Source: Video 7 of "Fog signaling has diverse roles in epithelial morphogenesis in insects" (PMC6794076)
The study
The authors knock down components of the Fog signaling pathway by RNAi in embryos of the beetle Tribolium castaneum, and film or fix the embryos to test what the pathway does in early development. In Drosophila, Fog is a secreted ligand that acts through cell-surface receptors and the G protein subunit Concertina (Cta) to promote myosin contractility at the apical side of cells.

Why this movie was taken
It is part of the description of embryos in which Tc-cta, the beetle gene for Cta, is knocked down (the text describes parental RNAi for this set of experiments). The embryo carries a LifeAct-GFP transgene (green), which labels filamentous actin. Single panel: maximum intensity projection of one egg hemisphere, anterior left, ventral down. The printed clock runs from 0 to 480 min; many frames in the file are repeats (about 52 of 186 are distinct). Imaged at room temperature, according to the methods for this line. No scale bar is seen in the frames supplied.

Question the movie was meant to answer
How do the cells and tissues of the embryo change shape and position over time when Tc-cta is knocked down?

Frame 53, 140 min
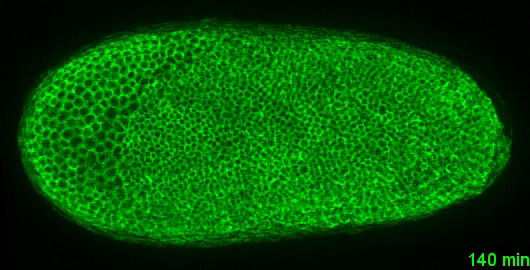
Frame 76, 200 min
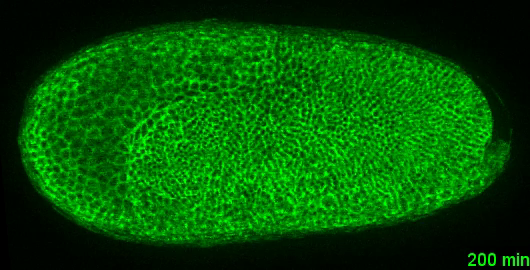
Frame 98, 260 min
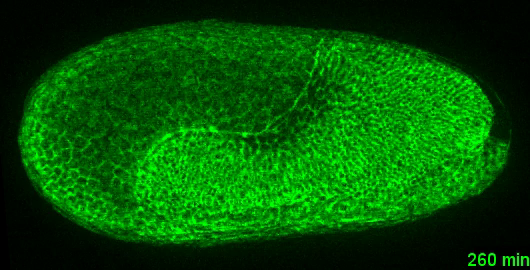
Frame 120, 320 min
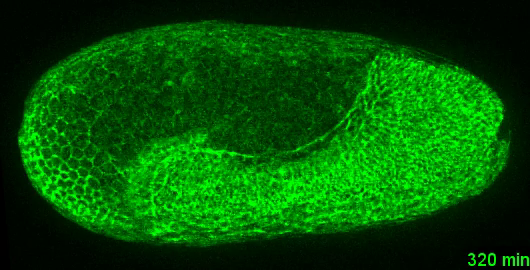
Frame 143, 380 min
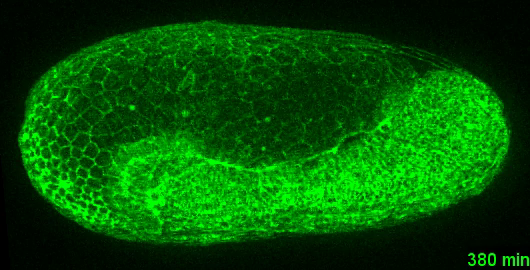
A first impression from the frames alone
Posterior pole splits into a retracting dorsal half and an outward-bulging ventral half, then the step is erased. Seen: from 120 min the ventral tissue reaches the eggshell while the dorsal tissue remains withdrawn. The step-like notch lasts until about 360 min and is gone at 380 min without a visible pit. Known: the wild-type embryo of this study forms a deep posterior fold by 220 min. Inference: posterior retraction may come from forces that do not need Cta, such as condensation of the rudiment, while Cta is needed to turn that retraction into inward bending. The ventral tissue would then buckle outward. A hidden fold cannot be excluded.

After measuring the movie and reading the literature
Posterior bulge resembles the paper's misplaced germ-cell cluster
In two of two filmed embryos with the beetle gene Tc-cta knocked down, a lump of cells sits outside the rear pole beside a temporarily withdrawn dorsal edge; it matches the cluster the authors already described as probable misplaced germ cells, although this film alone cannot prove what the cells are.

What cannot be settled comes first. Neither filmed Tc-cta embryo has a germ-cell marker or a sagittal section, and a test for a dark seam between lump and sheet was not diagnostic. Cell identity and the mechanism are inferred.

In the normal beetle embryo, cells at the rear pole constrict, sink as the primitive pit and deepen into the posterior amniotic fold. The future germ cells lie in the pit and leave the sheet on its inner side (source text). The knockdown embryo here forms no such visible fold. The first reader saw a step at its pole and read it as a retracting dorsal half and an outward-buckling ventral half.

The step is there. The ventral edge lies 12.5 px beyond the dorsal edge at 120 min, 19 px at 220 min and 2.5 px at 380 min, against 3.5 px at the start, in an egg about 500 px long. The anterior end does not move. But at 80-100 min the whole posterior face withdraws, ventral rows included, and only at 120 min does a dimmer lump refill the ventral gap.

The other scorable Tc-cta embryo (Video 2) also has a lump and a transient dorsal step, so the pair is 2 of 2. Its dorsal edge withdraws later, to about 20 px at 260 min, and returns by about 380 min. Its lump forms with no early withdrawal, which speaks against buckling as a consequence of retraction, and is then squeezed into a crescent. The wild type beside it withdraws and folds inward with no lump. A weak Tc-fog embryo has a posterior bulge, but next to a hole.

Against my reading, the lower part of the lump in the main movie looks continuous with the sheet, and the seam measure is as high at 0 min as at 260 min. Buckling is therefore unlikely, not excluded.

The authors mark this structure in Tc-cta knockdown (Fig 2G,H), call it a posterior ball of tissue, and find a Tc-tapas-positive outer cluster in 85% of 99 affected Tc-fog embryos. Place and timing agree. The need for the pathway in inward folding is the paper's own conclusion.

What remains is the withdrawal and return of the dorsal edge, in two embryos, undescribed in the passages and figures read. Wild-type embryos also withdraw, and the authors suspect that parental RNAi is incomplete, so Cta independence cannot be claimed. Tc-tapas staining with sagittal sections in several Tc-cta embryos would decide. I score the finding low.

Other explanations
(a) First reader: the ventral sheet buckles outward after Cta-independent retraction; about 12%. For: withdrawal precedes the lump in the main embryo; lower part of lump looks continuous with the sheet and the seam test is negative. Against: in Video 2 KD the lump region shows no prior withdrawal (rows 420-480 within 4 px of start until 160 min), so 1 of 2 embryos lacks the required first step; Fig 4C,F shows a rounded external cluster, though in Tc-fog KD. (b) Extruded hindgut or mesoderm tissue, alone or mixed with germ cells; about 9%. For: the hindgut is later external in 84% (N=19) of Tc-cta KD embryos. Against: that is after germband retraction, much later. (c) Imaging artefact; below 1%: fixed anterior end, repeat in a second embryo. Early withdrawal alone, untested: residual pit force from incomplete RNAi (about 50%), Cta-independent condensation or volume change (about 40%), other (about 10%). Withdrawal itself is normal: the wild-type gap on its fourth row rises from 7 px at 0 min to 27 at 100 and 35 at 120 min.

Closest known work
PMC6794076 (source, opened): the nearest; same structure and place in Tc-cta KD, identified as putative germ cells through Tc-fog KD. Left as new: only the timing of the dorsal edge's withdrawal and return, in 2 embryos. PMC7054018 (opened, passages): Drosophila fog mutants lack posterior midgut invagination and cta resembles fog; same need for inward folding, different animal, no extruded cluster in passages read. PMC6047830 (opened, passages): wild-type Tribolium cell movements, nothing on the pit or germ cells in the passages returned. PMC13569860 (search result only, not opened): Tribolium gastrulation light-sheet datasets.

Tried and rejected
Seam test for a dark line between lump and sheet: not diagnostic, as troughs before any lump are as deep and Video 2 KD is near control; it therefore counts against claiming shown separation, and I lowered the germ-cell reading from 88% to 78%. A fixed-threshold edge measure mixed eggshell glow with tissue and was replaced by a relative one. That failed on the Video 2 wild type (most rows pinned at the shell), so a shell-to-tissue gap was used, which detects the known pit but is unreliable after about 180 min. My earlier wording that the step-related withdrawal did not repeat in Video 2 KD was too strong: the early one did not, a late dorsal one did. Video 16 unscorable. Searches gave only the source paper as a direct match.

